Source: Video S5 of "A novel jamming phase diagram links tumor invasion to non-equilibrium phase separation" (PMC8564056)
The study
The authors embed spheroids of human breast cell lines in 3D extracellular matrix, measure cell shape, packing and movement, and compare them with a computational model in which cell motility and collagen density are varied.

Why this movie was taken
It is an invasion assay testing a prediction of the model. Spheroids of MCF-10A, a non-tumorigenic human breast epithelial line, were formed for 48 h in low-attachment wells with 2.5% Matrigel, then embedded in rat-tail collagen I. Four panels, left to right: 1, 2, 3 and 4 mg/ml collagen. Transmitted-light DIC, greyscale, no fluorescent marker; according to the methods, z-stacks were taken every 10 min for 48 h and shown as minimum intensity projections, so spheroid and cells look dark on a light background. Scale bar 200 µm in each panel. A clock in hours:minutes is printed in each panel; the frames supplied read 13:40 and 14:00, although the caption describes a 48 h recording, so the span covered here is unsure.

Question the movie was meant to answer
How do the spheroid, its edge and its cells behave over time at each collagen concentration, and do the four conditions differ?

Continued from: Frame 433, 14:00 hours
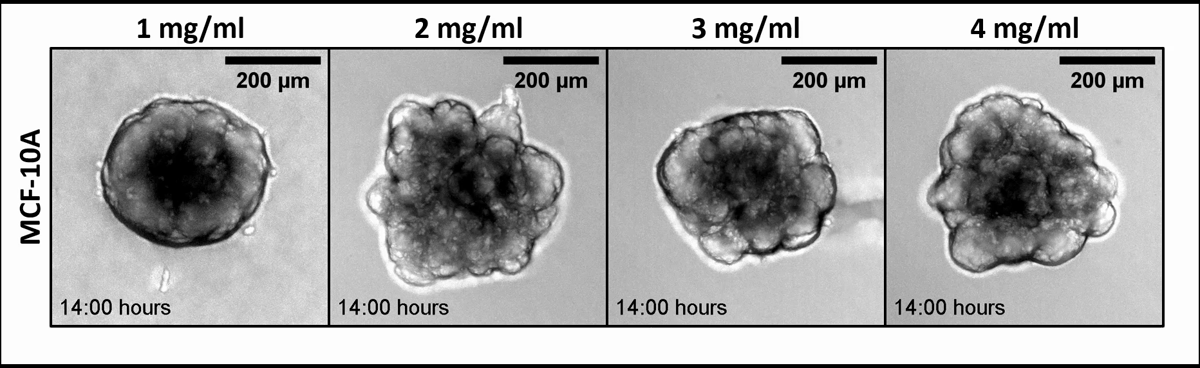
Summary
MCF-10A cells hold together through cadherin junctions and contractile actomyosin, while integrins let edge cells grip the collagen. Over the movie, cohesion prevailed. At 00:00 all four spheroids were clusters of rounded lobes. The 1 mg/ml lobes had merged into one smooth-rimmed mass by about 10:00–14:00, while at 2–4 mg/ml clefts remained; these mostly filled by 35:20. Junctions and cortical tension probably drove this merging by reducing free surface. Projected area rose by about 18% at 1 mg/ml, 35% at 2 mg/ml and roughly half or more at 3 and 4 mg/ml, and interiors became nearly opaque, which fits proliferation and closer packing, though thickness and the minimum projection also contribute.

Traction worked only locally. At 1 mg/ml a stalked cell broke free by 13:40 and probably divided by 14:20, with one daughter rejoining the rim. A spike formed by 16:20 probably shed another cell near 19:40; that cell then wandered out and back between about 60 and 120 µm. At 2 and 3 mg/ml, edge cells extended and withdrew protrusions and released single bodies, the last at 3 mg/ml between 46:40 and 47:20. At 4 mg/ml one short spike came and went (44:20–46:20). No strand of followers formed. The movie closes with single frames from 00:00 and 14:00.

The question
The movie answers this partly. It clearly shows that all four epithelia stay closed, with no collective invasion (22:00, 35:20, 43:20). MDA-MB-231 cells in a companion movie, at 2 mg/ml, stream out as many single cells, so invasion would have been visible. Edges smooth while individual cells probe, and some probably detach. Conditions differ: 1 mg/ml rounds earliest, expands least and has loose wandering cells; 2 and 3 mg/ml carry the most conspicuous protrusions (43:20); 4 mg/ml rounds slowly, expands strongly and shows no clear invasion. Protrusion therefore does not simply rise or fall with collagen density. With one spheroid per density and different starting shapes, I cannot attribute these differences to collagen; other work with the same spheroid protocol found no significant difference in MCF-10A spheroid area between 1 and 4 mg/ml or over three days (PMC9984376). Without nuclear or membrane labels, movement inside the spheroids and true packing stay unresolved.

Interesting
1. Lobes merge over hours, earliest at 1 mg/ml. The tissue may behave like a slow viscous fluid that denser collagen resists, though surface tension alone need not set the rate: other epithelial spheroids fuse faster than mesenchymal ones despite lower tension (PMC7387529). I am confident of the merging, but not of the cause. Test: match starting shapes across replicate densities, label nuclei, and inhibit myosin or E-cadherin.

2. Loose cells at 1 mg/ml travel out and back, and several return to the rim (17:00, 29:00, 35:00, 39:40). Detachment may be reversible, without lasting loss of epithelial identity. Confidence is moderate, because contact hides identity. Test: track sparsely labelled cells in 3D with an E-cadherin reporter, with collagen beads to separate migration from gel pull.

3. Protrusions persist at a few sites, such as the upper-left cluster at 3 mg/ml and the 2 mg/ml projection, which probably descends from a lobe present at 00:00. Inherited shape or gaps in Matrigel-derived basement membrane could favour these sites. Confidence is low. Test: image laminin and fibres alongside protrusions, or vary Matrigel during spheroid formation.

